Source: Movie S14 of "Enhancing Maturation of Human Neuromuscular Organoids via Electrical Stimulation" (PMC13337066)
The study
The authors grow organoids containing spinal cord neurons and skeletal muscle from human induced pluripotent stem cells, give some of them repeated electrical pulses during culture, and compare them with unpaced controls.

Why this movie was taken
It belongs to a day 60 set with an unpaced control and an organoid trained with constant pulses. This one had pulses stepped up every 10 days (0.5–1 Hz, 5–10 V, 2–10 ms), 30 min every other day, from day 30 to about day 60. The line is apparently WTC-11 with GFP-tagged titin, but the view is greyscale transmitted light, with no fluorescent marker shown. Single panel: one outer edge of one organoid fills about half the frame, sitting in a minimal volume of medium to limit drift. The label calls the recording spontaneous. Original recordings lasted 10 min at about 0.096 s per frame; no clock is printed and the playback speed of this file is unknown, with many repeated frames. Scale bar 50 µm.

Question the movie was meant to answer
Does the organoid border move, and if so how far, how often and how regularly?

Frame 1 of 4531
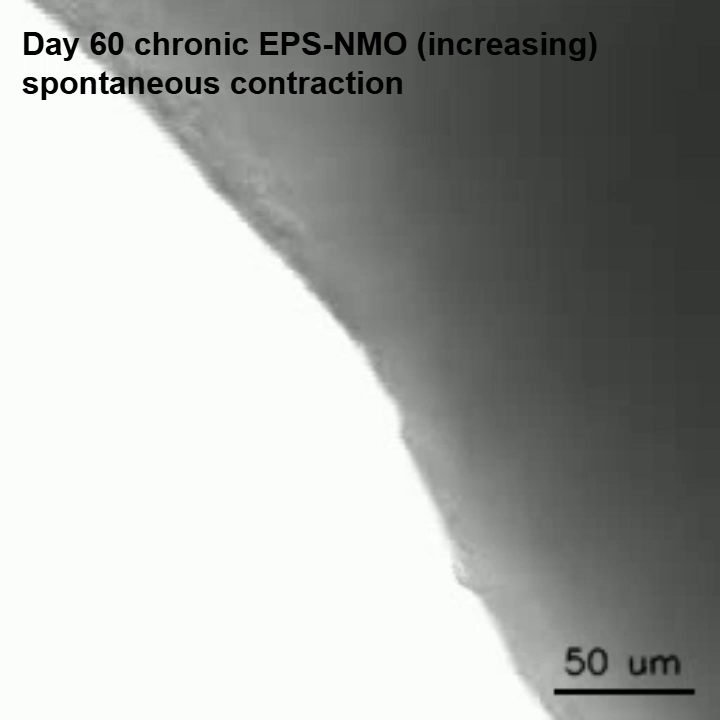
This organoid combines spinal cord neurons and skeletal muscle grown from the same human stem cells, and the tissue meets the medium along the border filmed here. In neuromuscular organoids generally, motor neurons release acetylcholine onto muscle fibres. The fibres depolarise, calcium leaves the sarcoplasmic reticulum, and myosin pulls on actin within sarcomeres, where titin acts as the spring that helps restore length. If enough fibres fire together and are mechanically coupled to the surface, their shortening should drag the border inward or sideways, and elastic recoil should return it.

The label says the recording is spontaneous, so any twitch here would have to start within the tissue, from neuronal bursts or from the muscle's own excitability; border movement alone cannot separate these. The experiment asks whether a month of escalating pulses has left tissue that contracts far, often and regularly.

At this moment the organoid is compact and cohesive: its thick interior blocks most of the light, while a thinner, more translucent rim ends in a continuous margin with a few small bumps, probably surface cells. Individual fibres and neurons cannot be made out. A single frame cannot show whether the muscle is resting or shortened, so this contour serves as the reference position.

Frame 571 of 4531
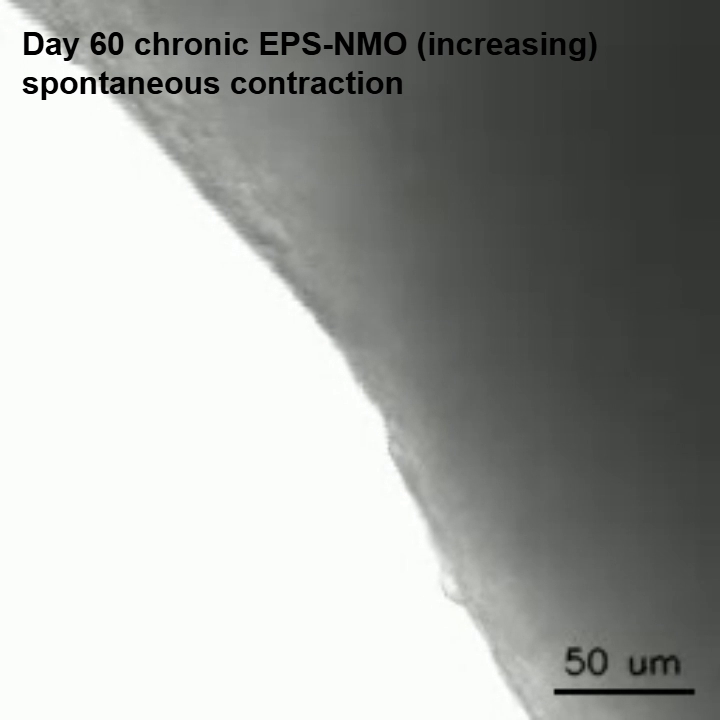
The organoid's muscle is already tugging on its surface: about five brief inward pulls of 0.7–2.5 µm interrupt a slow outward creep of roughly 5–6 µm. The first, near frame 153, draws in the small step and the rim beside it by about 1.7 µm while the far upper rim hardly moves, and it recoils within about eight frames. Soon after, near frame 177, the far upper rim moves in by about 2 µm while the lower margin moves slightly out. Movement that starts in different places, and reverses this fast, fits separate groups of fibres shortening and relaxing, although rocking of the organoid by contractions elsewhere could contribute.

The creep is a different process. Both surface bumps and the mottled rim tissue shift together and the contour keeps its shape, so slow settling or rolling of a free-floating body is the likeliest cause.

The pulls come at uneven spacings of roughly 50–180 frames. The lower bump now has a rounder outline, which fits slight rotation or a focus change better than cell growth.

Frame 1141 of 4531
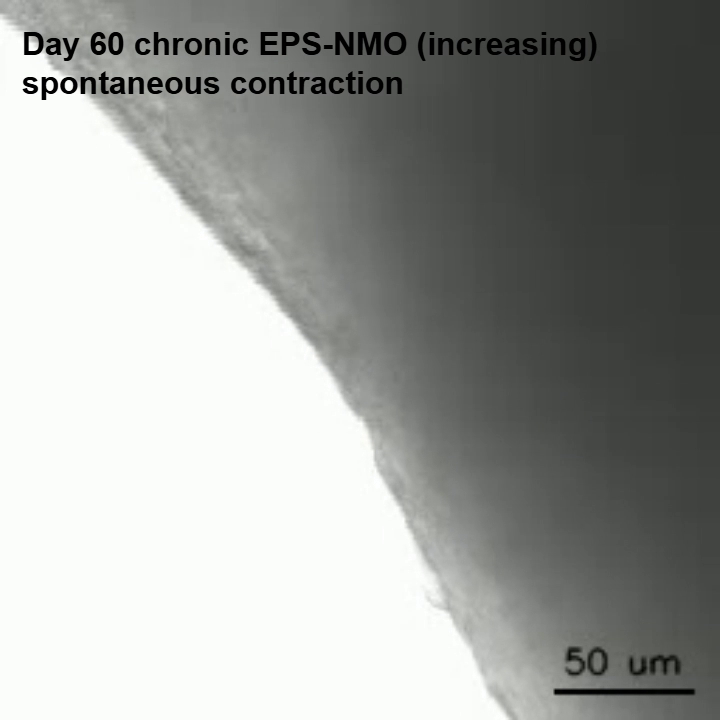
The organoid keeps contracting as it creeps outward another 6–7 µm: about seven brief inward pulls, mostly 1–2 µm, move the border and the mottled rim tissue together and then reverse. The upper rim takes most of each pull. Near frame 761 it moves in by about 1.5 µm while the lower bump and the margin beyond it stay within about 0.2 µm. Near frame 857 only the farthest upper stretch is drawn in, by about 1.5 µm, and the lower margin shifts slightly outward. Fibres under or near the upper rim are therefore probably the most active, with different groups recruited in different pulls.

The spacing, roughly 40–100 frames, is uneven, so this is not a steady pacemaker-like beat. Whether neuronal bursts or the fibres' own excitability set it cannot be told from movement.

Between pulls the rim advances almost uniformly, which still favours passive settling or rolling. The lower bump, rounder earlier, is fainter and flatter, which supports rotation or focus rather than a growing surface cell.

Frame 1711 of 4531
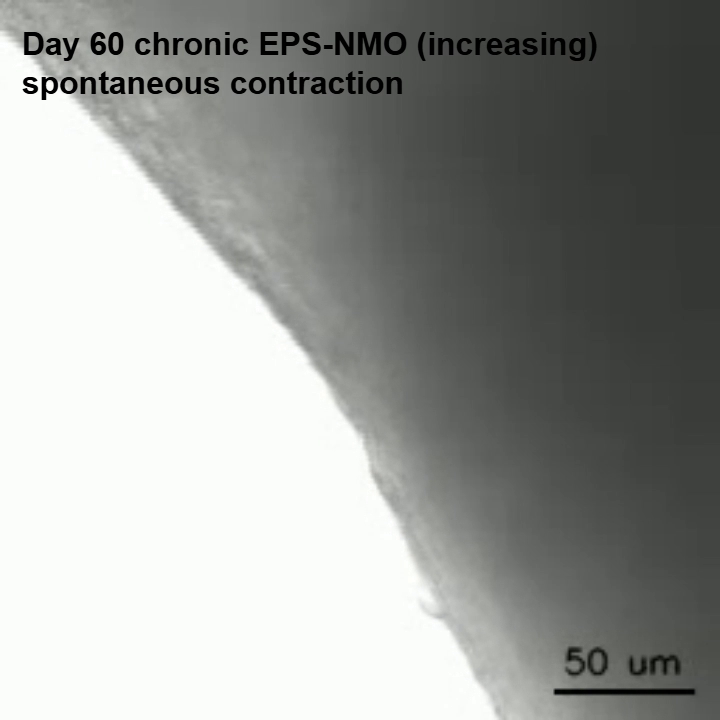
The organoid's muscle continues its brief pulls, about eight of them at roughly 1–2 µm, while the underlying outward creep slows to about 2–4 µm from 6–7 µm in the interval before. In most pulls the upper rim moves in about twice as far as the stretch between the step and the lower bump, so the surface is being bent or rocked rather than carried in evenly. Six crowd into the first half of the interval and only two follow in the second half, so the activity waxes and wanes instead of keeping a fixed period. Bursting motor neuron networks could produce such clustering, as could muscle that fires on its own.

The creep slows while the pulls persist, which suggests that the two have different causes. A decelerating, largely shared shift fits a free body settling toward mechanical rest; gradual loss of muscle tone would also level off and cannot be excluded.

The lower bump regains a crisp outline after fading, so its changing look probably reflects slight rotation or focus rather than growth or loss of a cell.

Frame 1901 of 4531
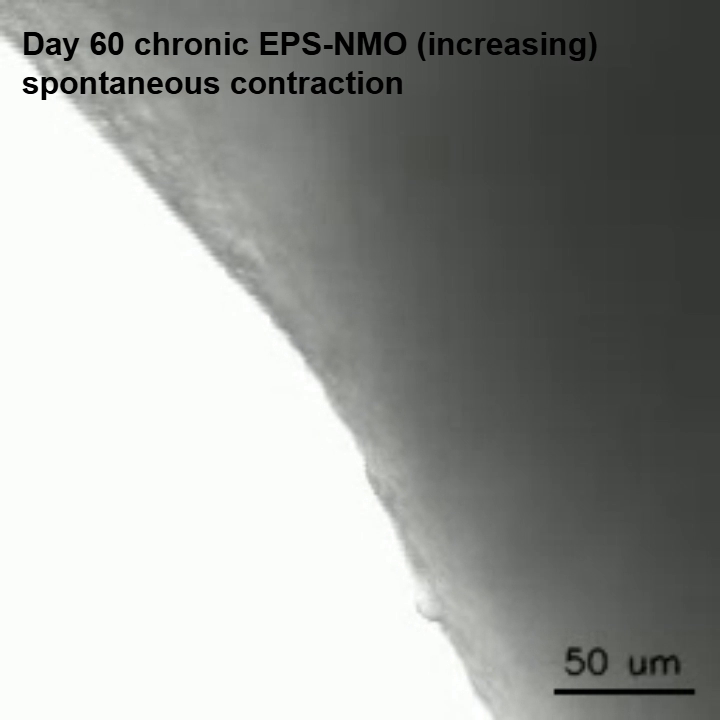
The organoid makes three more brief inward pulls of about 1–1.5 µm, spaced some 50 frames apart, against a continuing creep. These reach the lower margin almost as strongly as the upper rim, so more of the surface is moving together than in most earlier pulls, either because fibres are recruited more widely or because the whole organoid is rocked by a contraction outside this view.

Between pulls the border advances by about 1–2 µm along most of the rim and by a little over 2 µm at its lowest end. This span is only a third as long as the earlier ones, so the slowing I read as settling toward rest is not clearly continuing.

The small step in the contour has slid slightly along the margin and the lower bump looks rounder again. A gentle roll that brings a different profile of the surface into view would probably do this. The slightly uneven advance fits the same roll, although local changes in muscle tone could also distort the rim.

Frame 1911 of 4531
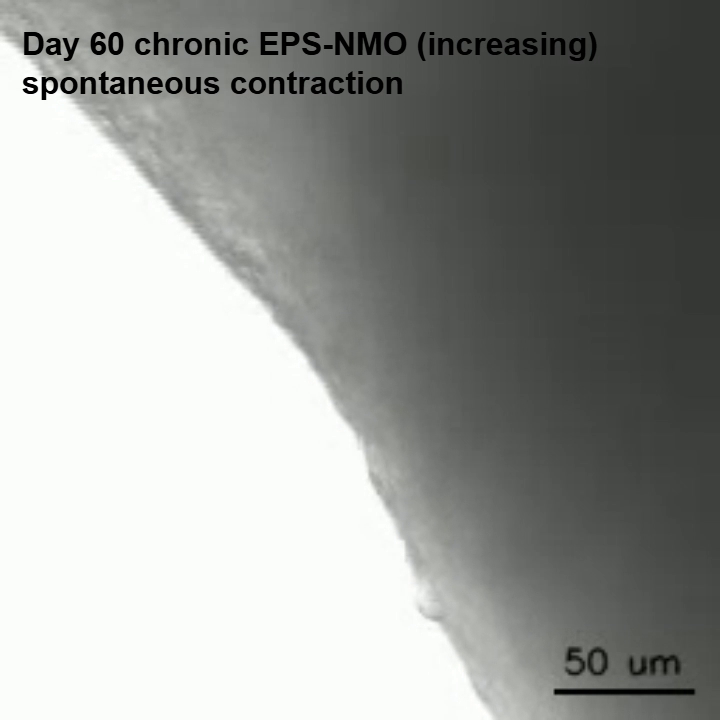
The organoid makes another of its brief inward pulls, caught here as it develops: within about ten frames the rim from its upper part down to the small step moves roughly 1 µm back toward the tissue. The displacement is greatest around and just above the step, fades between the step and the lower bump, and is almost absent at the bump and beyond. Settling of the whole body would shift everything together and had been carrying the edge outward, so a reversed, graded movement fits fibres near the upper rim contracting and tugging on the surface.

The mottled rim tissue moves inward by about the same amount as the contour, so a focus change at the edge is unlikely; a brief rocking of the organoid remains possible. The size is ordinary for this rim, similar to many of the pulls before it.

The rim has not recoiled by the end of this short span. Whether motor neurons or the muscle itself triggered the pull cannot be told.

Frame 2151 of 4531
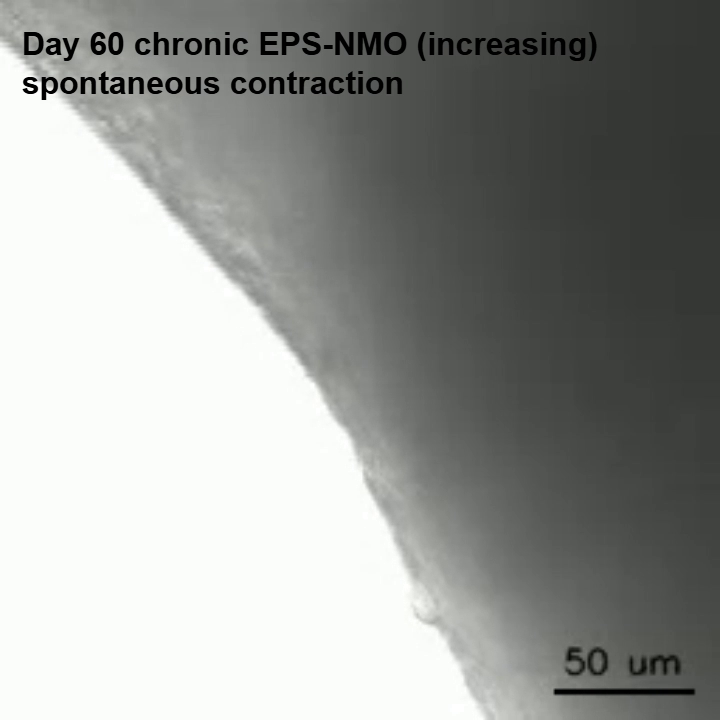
The organoid's rim recovers quickly from this pull: about half the inward movement reverses within eight frames, and the rim is fully back, and a little beyond, within about 30. Such a return is what muscle fibres would produce as calcium is pumped back into the sarcoplasmic reticulum, cross-bridges release, and titin and the surrounding tissue probably recoil. A rock of the organoid and its reversal could look similar.

Two further pulls of about 1 µm follow, near frames 1953 and 2033, and each also recoils. The activity therefore continues, but the last 100 frames or so contain only smaller fluctuations.

The border finishes about 2–3 µm farther out along the upper rim and 1–2 µm farther out at the lower margin. Part of the upper gain is recovery from the pull and the rest is drift. The contour above the small step, notched before, is smoother and straighter. Spacings of 40–80 frames between pulls here are within the uneven range seen earlier.

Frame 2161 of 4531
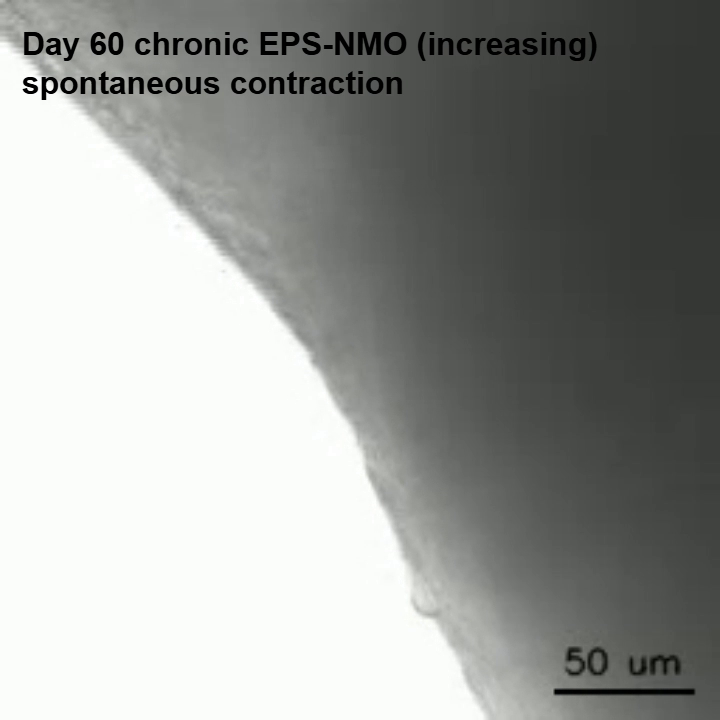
The organoid's muscle makes its strongest pull so far: the upper rim is drawn roughly 4–5 µm back toward the tissue within about ten frames, several times the usual 1–2 µm. It remains drawn in at the end, so recoil is not yet seen. The displacement peaks well above the small step, falls toward the far upper end, drops to 1–2 µm between the step and the lower bump, and is near zero at the lowest margin.

The lower bump does not move inward but slides about 2–3 µm along the margin toward the upper rim, as if the surface were being drawn toward the contracting region. Inward movement in one place and sliding toward it from beside it fit fibres shortening beneath the upper rim, although some rocking of the organoid could contribute. Mottled rim tissue visibly moves with the contour, so this is not an edge or focus effect.

The larger size probably means that more fibres fired together or that they stayed active longer. A synchronous motor neuron burst could do this, but the movement alone cannot show it.

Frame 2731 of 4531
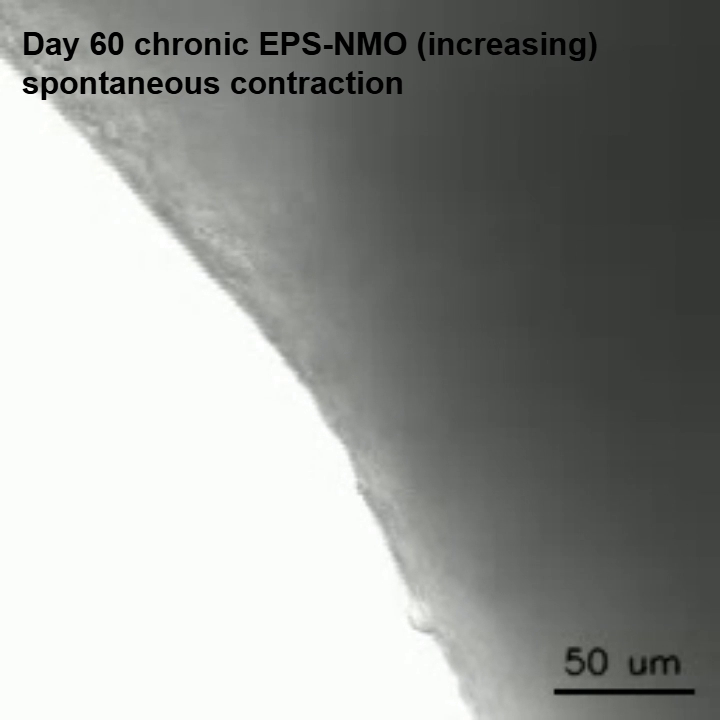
The organoid's upper rim releases from its strongest pull in two phases: about half of the movement reverses within 16 frames, and the rest takes until roughly frame 2290, more than 100 frames later. The fast part fits fibres relaxing and stretched tissue recoiling. The slow tail could be lingering tension in some fibres, viscous creep of the tissue, or the organoid rolling back into place. The lower bump slides back along the margin early, together with the fast phase.

After this recovery the muscle returns to small pulls, about six of roughly 1 µm, again at uneven spacings. The big contraction therefore neither silenced the tissue nor started a run of larger ones.

Over the whole interval the upper rim ends 8–9 µm farther out, but some 5 µm of that is recoil; the drift itself is about 3–4 µm, and 2–3 µm at the lower margin. Mottled rim tissue and the kinks in the margin also slide toward the lower end, so the organoid is probably still rolling slightly.

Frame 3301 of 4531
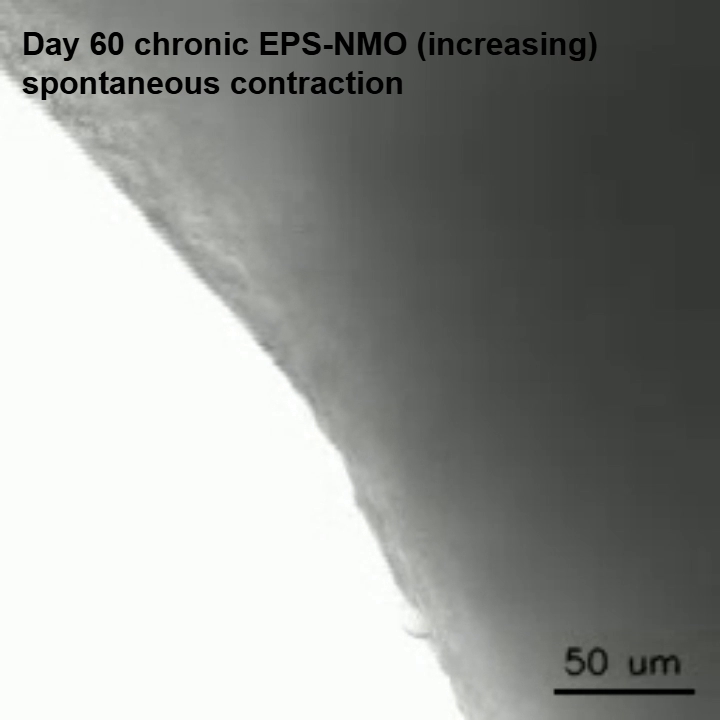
The organoid's muscle stays active through most of this interval, with about eight pulls of roughly 1 µm at the upper rim, and then contracts in a new place. Near frame 3257 the stretch between the small step and the lower bump is drawn in by about 3.5 µm while the upper rim hardly moves. It springs back by about 3 µm within eight frames, and the rim then stays roughly 1 µm in for several tens of frames before recovering. The upper rim led the earlier strong pull, so at least two parts of this surface can be tugged separately, probably by different groups of fibres. A simple rock of the whole body would not produce such a local dent.

Between pulls the border advances by about 3–4 µm along the upper rim and 2–3 µm lower down, the same slow creep as before.

Mottled tissue and the small step slide toward the lower end while the lower bump becomes a shallower crescent. Rolling is probably still carrying surface cells through the visible profile, so loss or shrinkage of a cell is not needed to explain this.

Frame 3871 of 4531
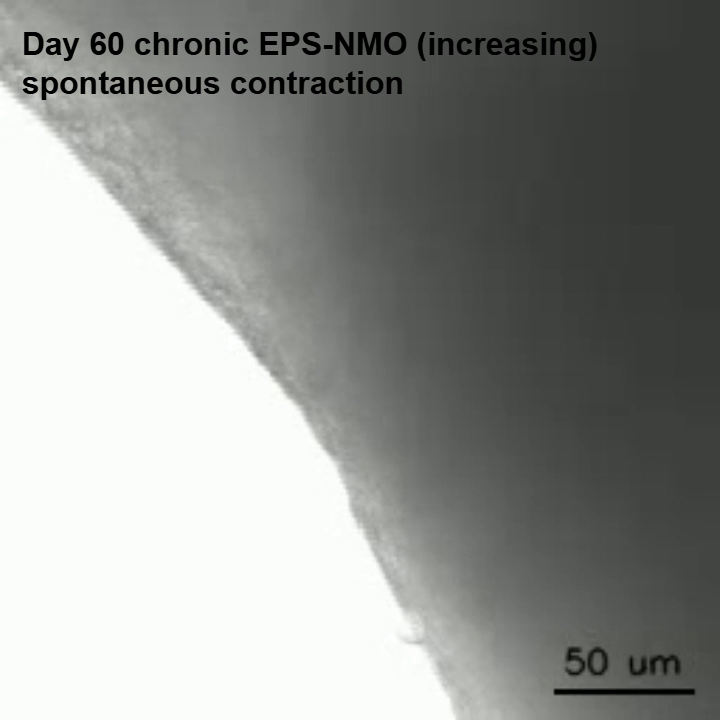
The organoid's pulls stop. No inward movement of 0.7 µm or more appears at any point along this interval, after a long stretch in which they came every 25–180 frames, and the rim now wavers by only about 0.1 µm around its drift. Either the muscle has fallen quiet, or its contractions no longer reach this part of the surface.

Several causes would fit: a silent period between bouts of neuronal activity, fatigue or depleted transmitter, a change in the small volume of medium, or a roll that has turned the active patch away. The last is weaker, because the surface keeps advancing at much the same pace as just before and its contour changes little.

The creep continues without the pulls, at about 3–4 µm along the upper rim and 3 µm lower down, spread evenly over the interval. The drift therefore does not need ongoing contractions. The rim above the small step is straighter and meets the lower margin at a more distinct corner, probably from the same slow roll.

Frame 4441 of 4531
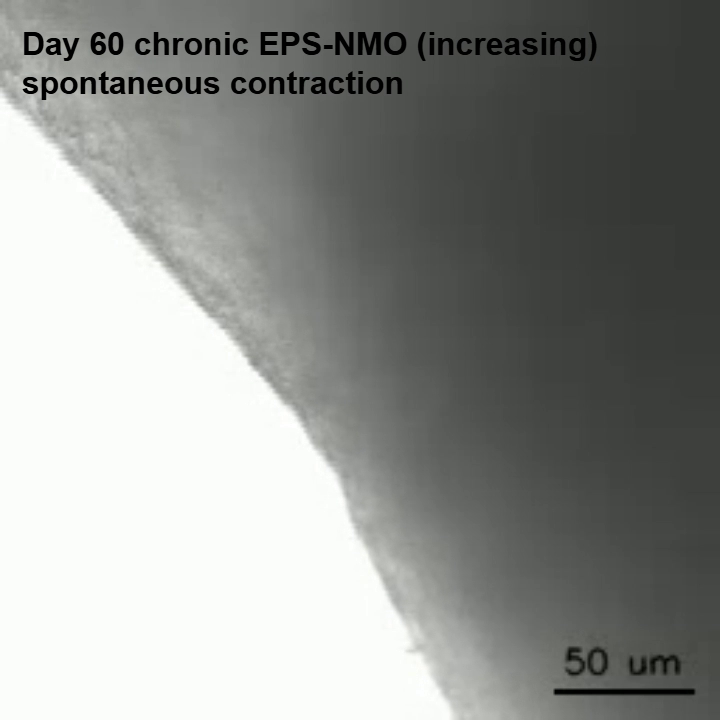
The organoid's quiet spell continues for about 260 more frames and then breaks with a single weak pull: between about frames 4130 and 4190 the upper rim moves in by roughly 1 µm and returns, with less movement toward the lower bump. It has the same upper-rim pattern as the earlier contractions but develops more slowly, so the muscle, or whatever drives it, has probably not failed but is active far less often. After it the rim is still again for the rest of the interval.

The underlying creep goes on, about 3 µm at the upper rim and 1–2 µm lower down, and the corner and lower bump slide roughly 2–3 µm along the margin. Slight uneven rolling explains this most simply. The bump thins to a small spike, so that surface cell has probably rotated out of profile rather than been lost.

The long silence followed by one small pull shows that the spontaneous activity is not at a constant rate. Nothing here identifies the cause of the change.

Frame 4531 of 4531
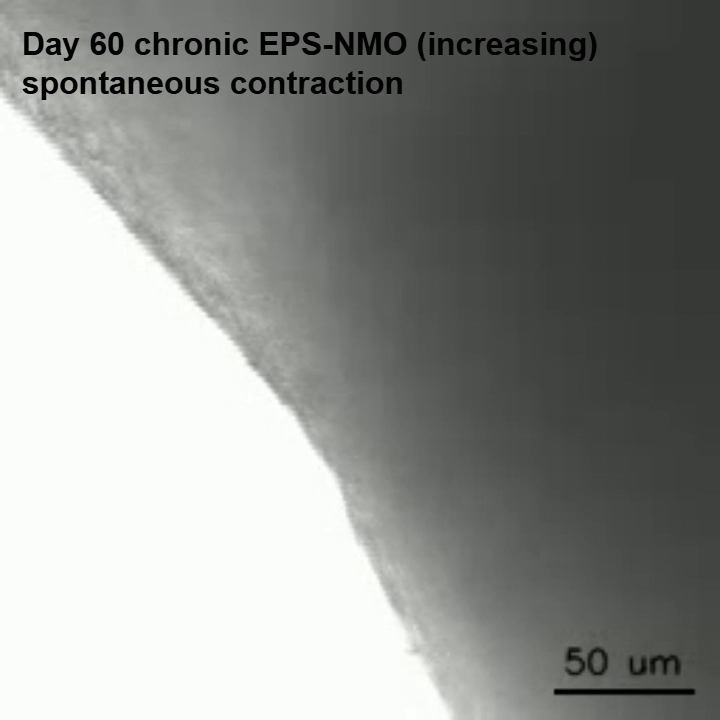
The organoid twitches once more near the end: around frame 4473 the rim moves inward by about 1 µm and is back within eight frames. This pull is more uniform than most, about 1 µm along the upper rim and still 0.5–0.7 µm at the lower bump and beyond, so a contraction elsewhere that shifts the whole organoid is at least as likely as one just beneath this rim. Its speed matches the frequent small pulls seen before the quiet spell, so some fibres can still shorten and relax promptly.

Otherwise the tissue is nearly still. The upper rim, corner and lower margin finish within about half a micrometre of where they began, and the small surface spike keeps its place. At the recent drift rate the rim would creep only about that far over so short a span, so this stillness does not show that settling or rolling has ended.

One isolated twitch in this span does not show whether regular activity is returning.

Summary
Neuromuscular organoids join spinal cord neurons to skeletal muscle. In such tissue generally, motor neurons release acetylcholine, fibres release calcium from the sarcoplasmic reticulum, and sarcomeres shorten; mechanically coupled fibres can then drag the surface inward, and elastic recoil returns it. Here only the border reports this, since individual fibres, neurons and titin cannot be seen.

Two movements are superimposed. The organoid crept outward by about 28–34 µm from frame 1 to 4531, carrying its surface features along, as expected if a free body is settling and rolling. Against this drift the rim made about 40 brief inward pulls before frame 3300, mostly 1–2 µm and usually strongest at the upper rim, with the mottled rim tissue moving along. Two were much larger: about 4–5 µm at the upper rim by frame 2161, and about 3.5 µm between the step and the lower bump near frame 3257. The pulls then stopped for over 800 frames, and only two small ones followed, near frames 4161 and 4473. They were probably spontaneous muscle contractions, although rocking of the organoid by contractions out of view could contribute.

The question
The movie answers much of it. The border moves inward and recoils repeatedly, typically by 1–2 µm and at most by about 5 µm. The drift should not be counted as contraction amplitude: the unpaced day 60 control creeps out even farther, about 44–48 µm. Before frame 3300 the median spacing was about 70 frames for pulls of at least 0.7 µm. Spacings ranged from about 25 to 180 frames, so the rhythm was irregular, and activity was then nearly absent. These counts come from every eighth frame and depend on the size cut-off, so the briefest pulls may be missed or look too small. Playback speed is unknown; only if the file spans the full 10 min would 70 frames be roughly 10 s.

In the control movie, the same measurement finds just three pulls of about 1.5 µm, about 1,080 frames apart; in the constant-pulse organoid it finds about 40. More frequent pulls with training would fit this, but one organoid per condition cannot establish it. The movement also does not show whether neurons started the pulls. In another human neuromuscular model curare blocked spontaneous contraction (PMC10730704), whereas human stem cell-derived myotubes can also contract spontaneously in culture (PMC7712960).

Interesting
1. The pulls stopped after frame 3300, while the drift carried on unchanged. I am confident of the pause and unsure of its cause: a gap between neuronal bouts, fatigue, a change in the small volume of medium, or a roll that hid the active region. Longer recordings with calcium imaging of neurons and muscle would show which fell silent; adding acetylcholine during the pause would test whether the fibres could still respond.

2. Different pulls moved different stretches: the step near frame 153, the far upper rim near 177 and 857, a broad upper stretch at 2161, and the margin between step and bump at 3257. This suggests several independently active muscle groups. Confidence is moderate, since rolling and rocking complicate locality. GFP-titin imaging with a spectrally separate calcium indicator would show whether separate fibre groups shorten, and blocking acetylcholine receptors would test for neuronal drive.

3. The largest contraction released in two phases, half within about 16 frames and the rest over more than 100, while the frame 3257 pull mostly sprang back within eight. The slow tail may be lingering activation or passive tissue creep; confidence in the timing is good and in the cause low. Calcium imaging would separate them: calcium should stay raised only if the fibres remain active.

